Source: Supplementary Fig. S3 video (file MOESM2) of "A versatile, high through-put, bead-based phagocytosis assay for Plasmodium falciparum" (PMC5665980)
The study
The authors develop a flow cytometry assay of antibody-mediated phagocytosis, using the human monocyte line THP-1 and fluorescent beads coupled to the malaria antigen VAR2CSA and treated with human plasma.

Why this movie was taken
It is a specificity check. THP-1 cells on polylysine-coated plastic are given two kinds of bead, 5.0-5.9 µm across, one coupled to VAR2CSA and the other to an irrelevant protein, keyhole limpet hemocyanin (KLH). Bead dyes are yellow (GFP filter, presumably shown green) and nile blue (TxRed filter, presumably shown red). The pairing of antigen and colour was also swapped between experiments; which pairing this file shows is not stated. The cells are unlabelled and seen in bright field, overlaid with both fluorescence channels. Single panel; 37 °C, 5% CO2; magnification 320X; one frame every 30 s for 1 h, started immediately after adding beads. No clock or scale bar.

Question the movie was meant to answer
Do THP-1 cells take up the two kinds of bead, and does uptake differ between them?

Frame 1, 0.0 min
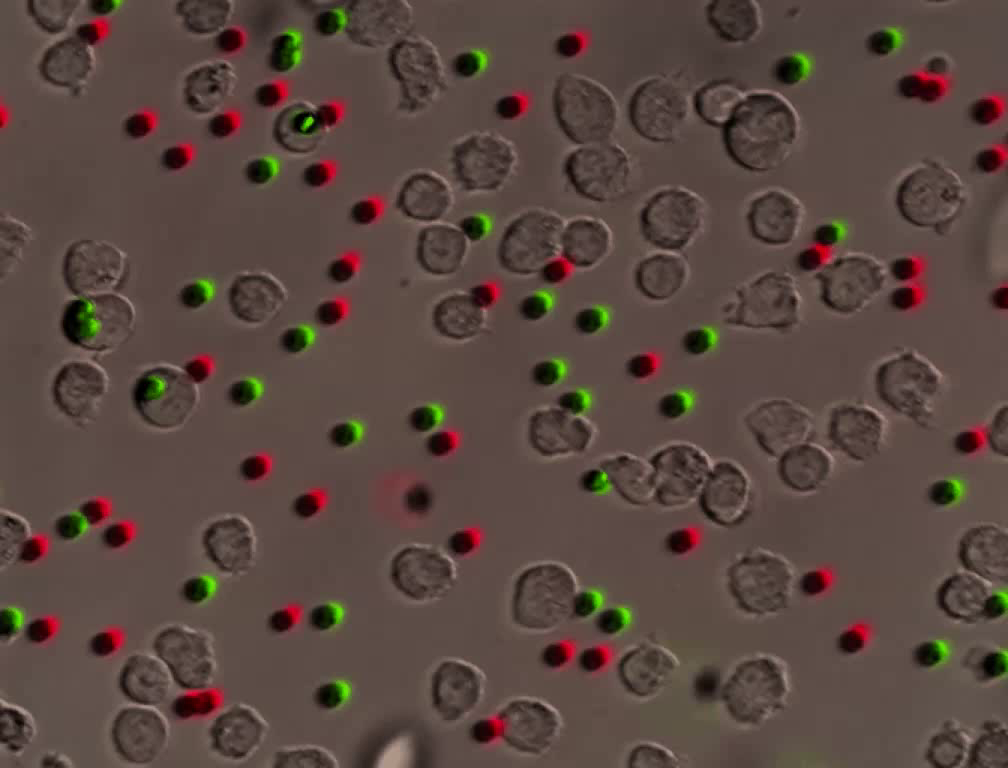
THP-1 monocytes are meeting two kinds of bead, each about the size of a small red cell. VAR2CSA is the protein that *Plasmodium falciparum* displays on infected erythrocytes to anchor them in the placenta. IgG against it, if present in the plasma, should coat the VAR2CSA beads with their Fc ends outward, while KLH beads should carry little. In other work, clustered Fcγ receptors on monocytes trigger Syk signalling and local actin assembly, which pushes a membrane cup around the particle until it closes into a phagosome. Giving the same cells both beads tests whether antigen-specific antibody, rather than general stickiness, drives uptake.

Most cells are still empty and rounded, with small surface ruffles, and a few are drawn out into a tail-like projection. Most beads of both dyes lie free between them. Beads of each dye touch cell margins, so random encounter alone does not separate them. Three cells, however, already hold GFP-filter beads within their outlines, whereas I see no nile blue bead clearly inside one. These were probably captured while the beads settled before imaging, although one focal plane cannot exclude beads lying on top. This early bias suggests, without proving, that the GFP-filter beads carry VAR2CSA.

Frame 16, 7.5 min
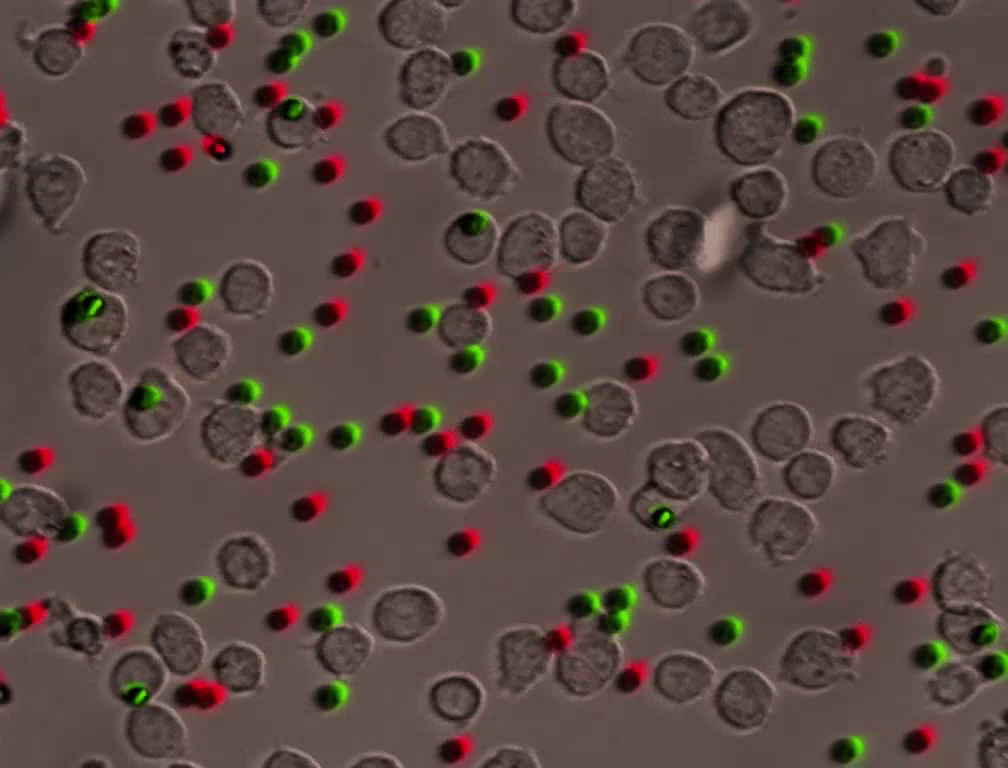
THP-1 cells are now completing uptake, so far only of GFP-filter beads. In the central cluster, a cell touches such a bead with its narrow end for about 3 min, then encloses it within its outline by 4 min and carries it along as it rounds up. A cell nearby takes in the bead at its margin by about 3.5 min, and one at the right edge encloses its own between 6 and 7 min, making six clearly loaded cells. In the lower left, a bead dropped onto a cell's edge at about 5 min and sits there in a different focal plane, so it may only be adhering. Minutes of contact followed by fast enclosure fits Fcγ receptors engaging IgG step by step around the bead until an actin-driven cup closes, although neither is visible here.

Nile blue beads are touched often but none is clearly inside. One cell stays against one for about 4 min, then crawls off and leaves it behind, as expected if no ligand holds the membrane. Contact with a GFP-filter bead is not always enough either: one still sits at a cell's edge after 7.5 min, perhaps reflecting differences in cell readiness or opsonisation.

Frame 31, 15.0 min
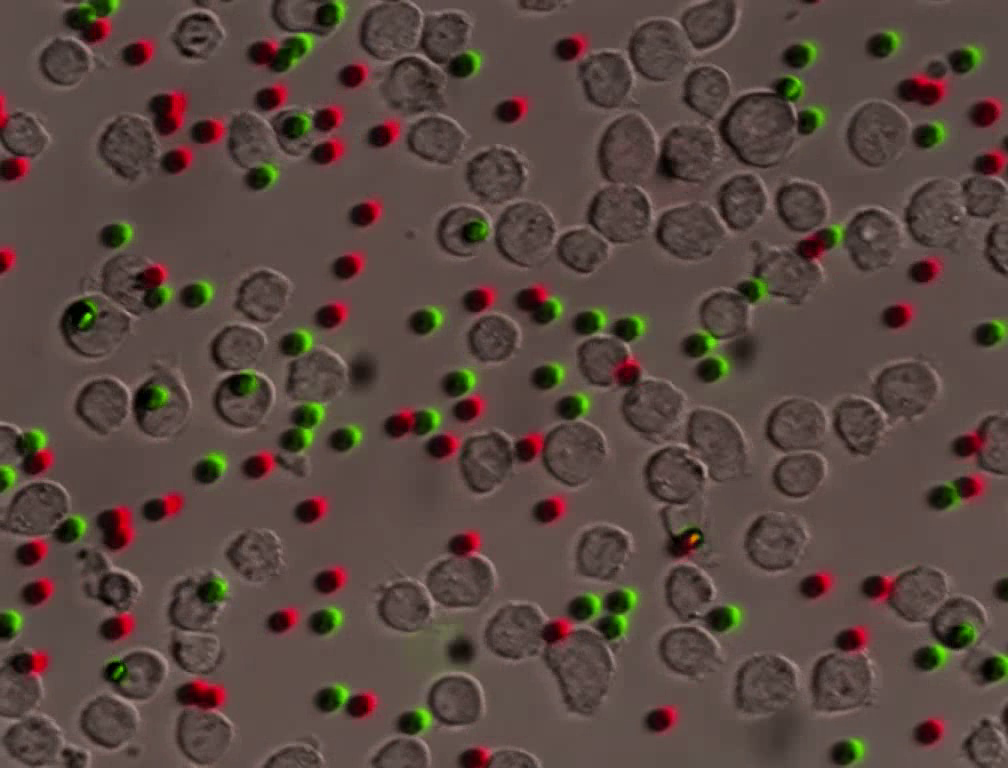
The THP-1 cells continue to take up GFP-filter beads slowly and selectively. The clearest new event is in a cell left of centre that had several of these beads at its border. One stays against its margin until about 11 min, lies within its outline by 12.5 min and remains there. The delay followed by quick enclosure again fits receptor engagement, then cup closure. The cell leaves the neighbouring beads outside, so uptake is local to one contact.

An already loaded cell in the upper left stays beside nile blue beads without clearly enclosing one, so active phagocytes still seem to discriminate. In the stretched, loaded cell below the central cluster, the GFP-filter bead now overlaps a nile blue one; this plane cannot show whether both are inside.

Contact remains reversible: a central cell moves off a GFP-filter bead it had been touching. Another bead overlaps a lower cell at 10 min but lies beside it by 11 min, probably having settled on top and slipped off, so brief overlap is not uptake.

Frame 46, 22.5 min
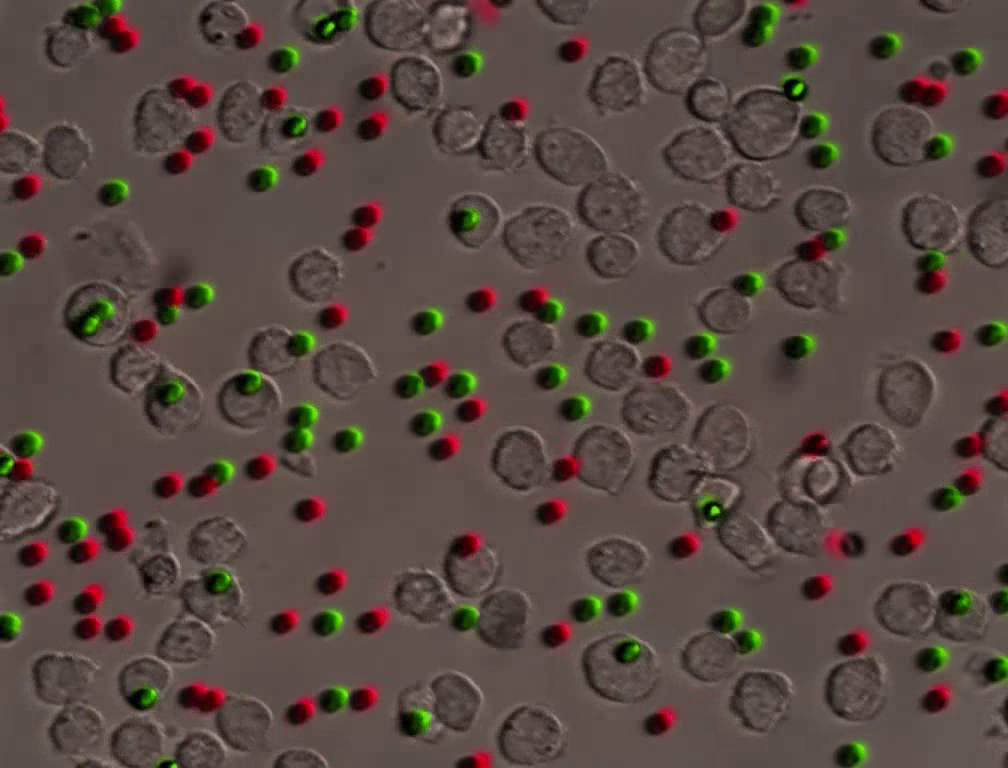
The THP-1 cells make further clear captures, again only of GFP-filter beads, and one takes a second. An elongated cell low in the centre, next to three such beads at 15 min, has one at its ruffled edge by 16 min. The cell draws it away from the other two, holds it within its outline by about 19 min, and then rounds up with it still inside. In the lower left, a cell with a bead at its margin has it within its outline by about 16.5 min. At the top left, a cell already holding one bead gathers another between about 19 and 22.5 min, so one phagosome does not block the next. The ruffling probably reflects actin-driven membrane extension around an opsonised surface.

The stretched cell below the central cluster settles an earlier doubt: by 19 min the nile blue bead lies separately outside, while the GFP-filter bead stays with the cell. That overlap was therefore not stable co-uptake. Elsewhere, nile blue beads remain at cell margins for minutes without clear enclosure, which strengthens the case for ligand-dependent uptake. Yet a GFP-filter bead left of centre also stays at a margin throughout, so contact with the preferred bead still does not guarantee engulfment.

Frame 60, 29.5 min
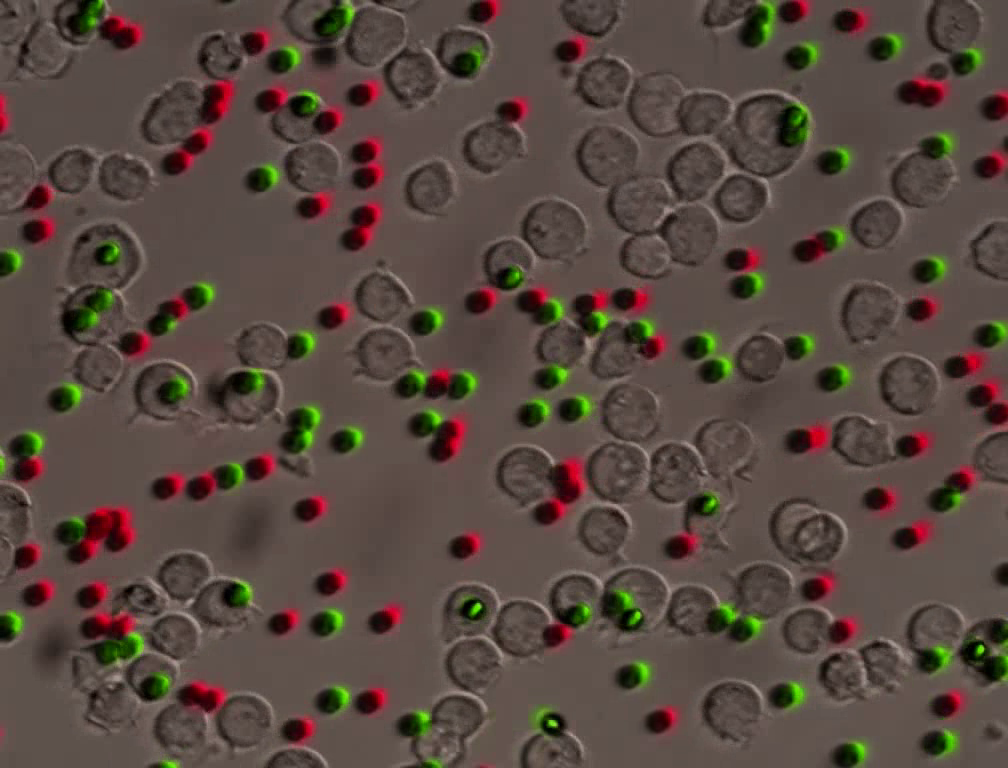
The THP-1 cells enter a busier phase of uptake, still only of the GFP-filter kind, and more of them take several beads. The large upper-right cell keeps one at its edge until about 26.5 min, then draws it and a neighbouring bead within its outline by about 27.5 min. At the right edge, a cell loaded earlier now appears to hold three. The large loaded cell low in the centre moves up to two free beads and overlaps a second. Loading evidently need not exhaust a cell's receptors or spare membrane, although one focal plane leaves some of these beads' enclosure uncertain.

Single captures continue too. Low in the centre, two more cells enclose a GFP-filter bead, by about 25.5 and 27 min, while the nile blue bead touching a cell nearby stays outside; a cell near the top does so by about 27.5 min. The stretched cell again overlaps a nile blue bead and leaves it out.

A GFP-filter bead appears over a spread cell at the left around 26 min, probably having settled from above. It stays there as the cell becomes better defined, so capture is possible but unproven.

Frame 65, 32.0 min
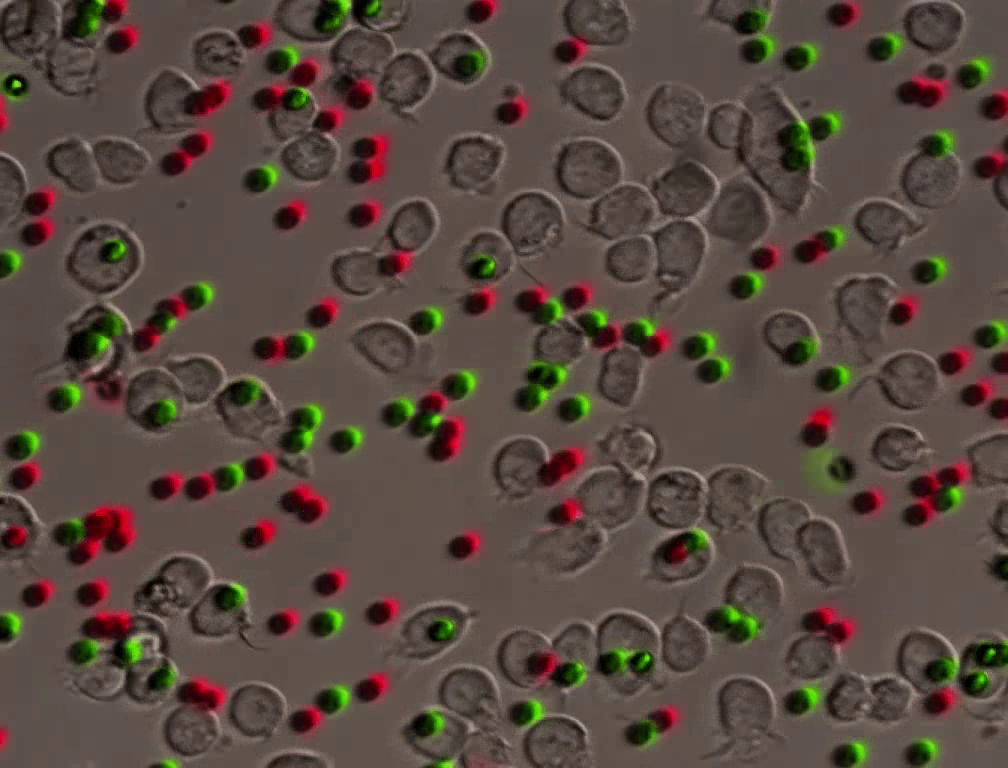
The THP-1 cells keep capturing GFP-filter beads, but one now gives the first strong sign of nile blue uptake. The stretched cell below the central cluster, already carrying a GFP-filter bead, retracts and rounds from about 30.5 min. The nile blue bead it had left outside meets the GFP-filter bead at the cell's edge by 31 min, and by 31.5 min both lie within its outline. A cell at the left edge also now overlaps a nile blue bead, though less conclusively. Selectivity therefore looks strong but not absolute. Membrane moving around the GFP-filter bead may have swept in its neighbour: in other work, macrophages engulfed uncoated beads joined to IgG-coated ones (PMC11596049). A little nonspecific protein may also make the bead adhesive, and a bead lying on top remains possible.

GFP-filter uptake still dominates. A cell right of centre touches one at 31 min and has it largely within its outline by 32.5 min, starting from about 32, while a cell at the lower edge brings its neighbouring bead inside. The right-edge cell now appears to hold four. The large upper-right cell keeps its two beads as it elongates and meets a third, so loading has not stopped its shape changes.

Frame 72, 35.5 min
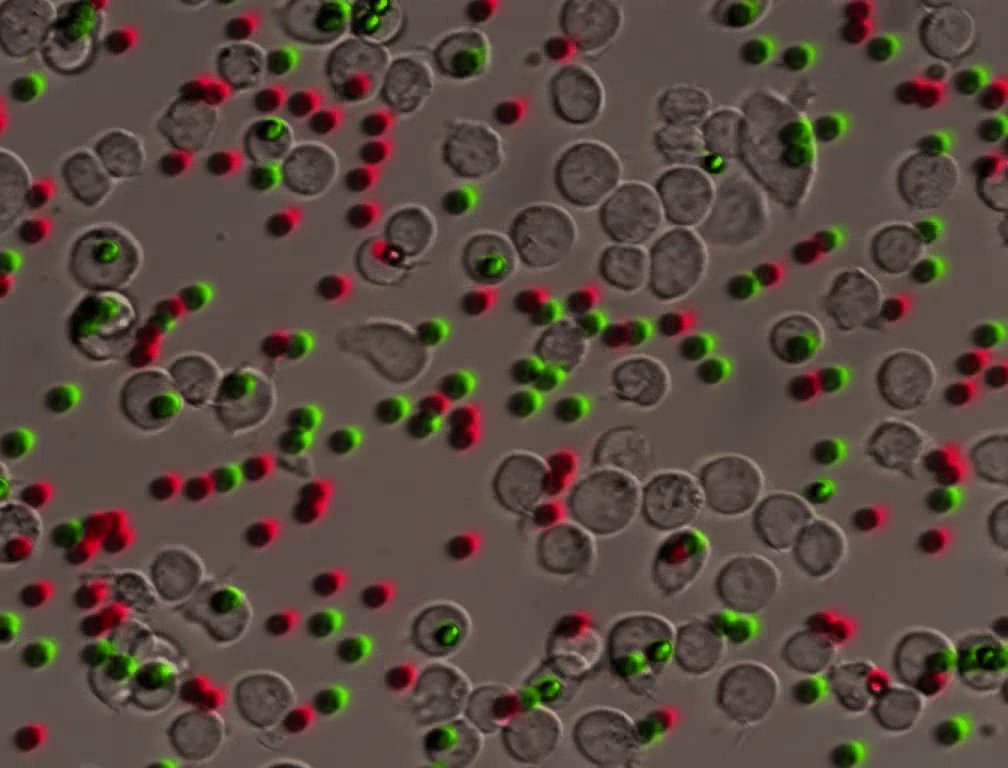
The THP-1 cells are finishing captures begun earlier and keeping their beads as they move, as expected if these are sealed inside phagosomes rather than resting on the surface. The cell right of centre rounds up with its GFP-filter bead now fully within its outline, and one in the upper left does the same. A small cell low in the centre, touching both kinds, encloses the GFP-filter bead by about 35 min and carries it away, leaving the nile blue bead outside. Its two-bead neighbour holds both beads, making double uptake more convincing.

The mixed-load cell below the central cluster draws out a short tail with both beads still in place, which strengthens the case for real nile blue uptake. Near the top, another cell now overlaps a nile blue bead. Others over cells left of centre and at the lower right sit at a different focal height, so probably rest on top; the lower-right one has just settled. Several empty cells in the central cluster still touch nile blue beads without enclosing them.

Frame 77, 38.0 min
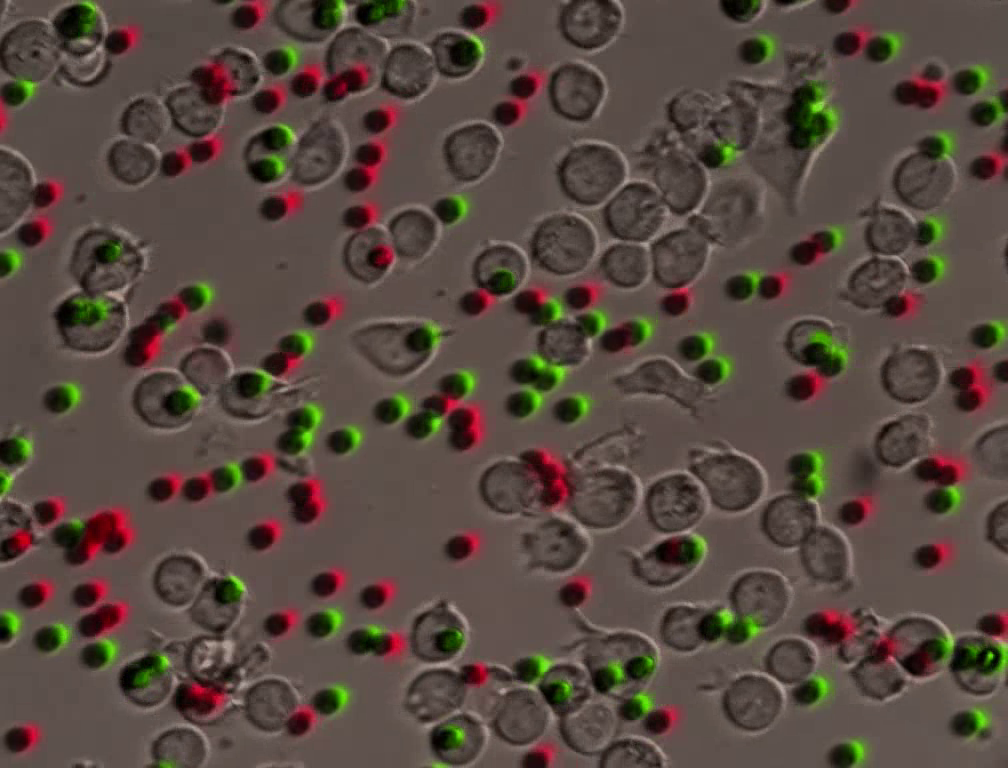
The THP-1 cells still favour GFP-filter beads, and one cell shows that choice directly. The loaded cell right of centre pulls a GFP-filter bead off its nile blue neighbour between 37.5 and 38 min; the bead now overlaps the cell while the nile blue one stays put. So fast a transfer suggests membrane or a thin projection gripped an opsonised surface and retracted, probably through actomyosin, though enclosure is unproven.

The teardrop-shaped cell left of centre completes a slower capture: a bead at its margin at 35.5 min lies within its outline by about 37 min, with membrane extending past it. A loaded cell in the upper left brings in a second bead from its margin, and the large upper-right cell flattens and ruffles while gathering a third bead by 36.5 min and a fourth by 38 min, so loading has not ended their activity.

Nile blue uptake is also gaining support. The bead I judged to rest on top of a cell left of centre has come into the cell's focal plane, within its outline, so it may have been engulfed. At the lower right, a cell holding a GFP-filter bead now also has a nile blue bead within its outline, a second mixed load. The first mixed-load cell crawls with both beads in place.

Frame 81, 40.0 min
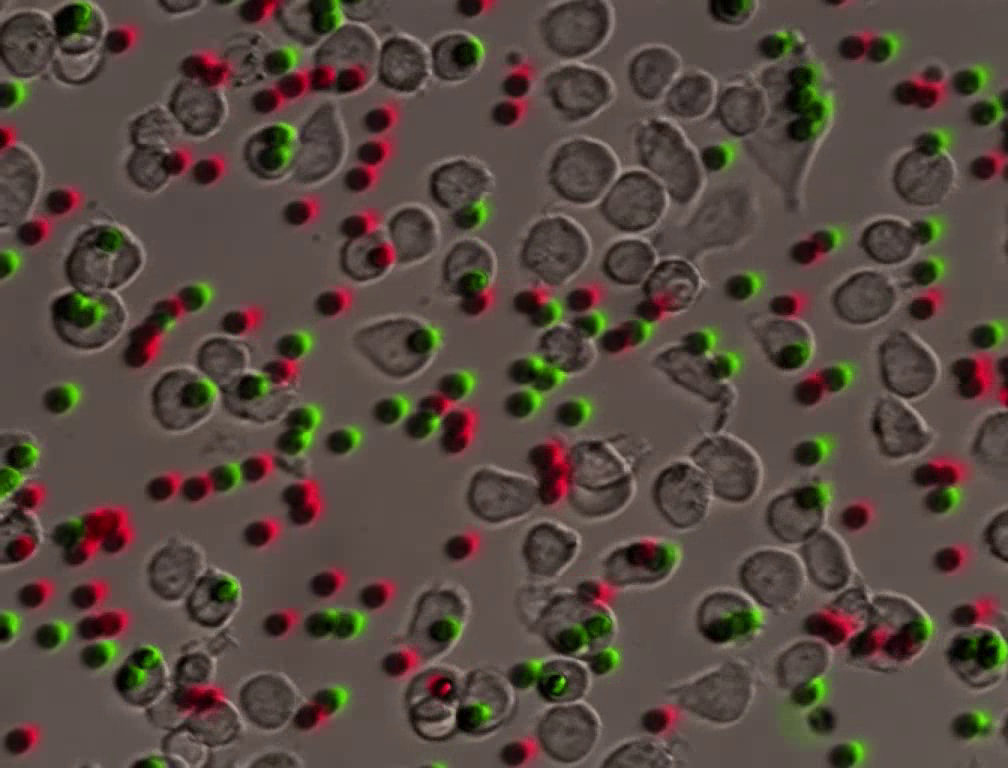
The THP-1 cells make two clear captures of GFP-filter beads and let another bead go. Low and right of centre, a cell touching one of two adjacent beads takes it within its outline by about 39 min, then gathers the second by 40 min, taking it from the margin of an empty neighbour. Above it, a rounded cell draws in the nearer of two beads between 39 and 40 min, leaving its partner outside. This sequential, bead-by-bead uptake fits cups forming locally where opsonised surface meets receptor.

The grip on the bead right of centre did not hold: by 39 min that bead lies outside again beside the nile blue one, while the cell's first bead stays inside, so this contact was reversible before closure.

The mixed-load cell still carries both beads. Low in the centre, another cell comes to overlap a nile blue bead it had bordered, but the bead's different focus suggests it may sit on top.

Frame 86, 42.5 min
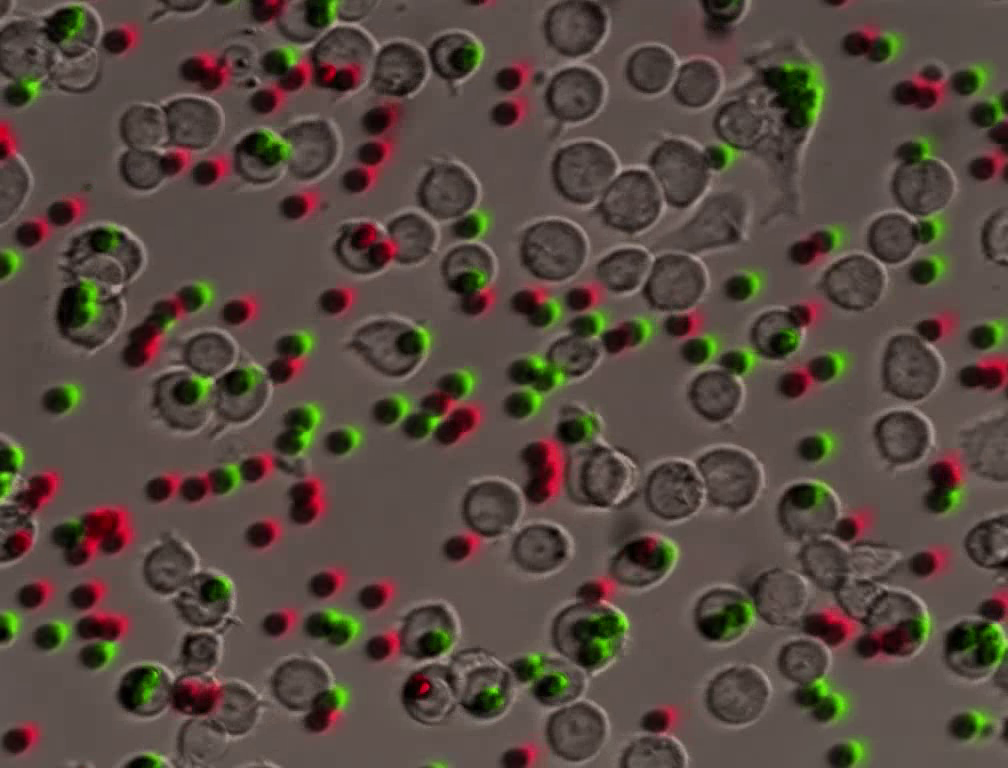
The THP-1 cells are finishing several GFP-filter captures while still letting some contacts go. Right of centre, a cell whose bead protruded at 40 min holds it within its outline by about 41 min. The nile blue bead beside it comes to touch the same cell yet stays out. Low in the centre, the two-bead cell appears to gather a third by about 42 min, and the large upper-right cell pulls its beads into a tight cluster.

The cell bordering the nile blue cluster instead extends membrane around a GFP-filter bead on its far side by 42.5 min, and the bead shifts toward it. This is probably an early actin-driven cup or grip, not yet uptake. In contrast, a tailed cell touching two GFP-filter beads retracts and rounds, leaving both outside.

Nile blue uptake gains support: the cell left of centre now overlaps two such beads, though one focal plane cannot prove enclosure. The mixed-load cell rounds up, keeping both beads.

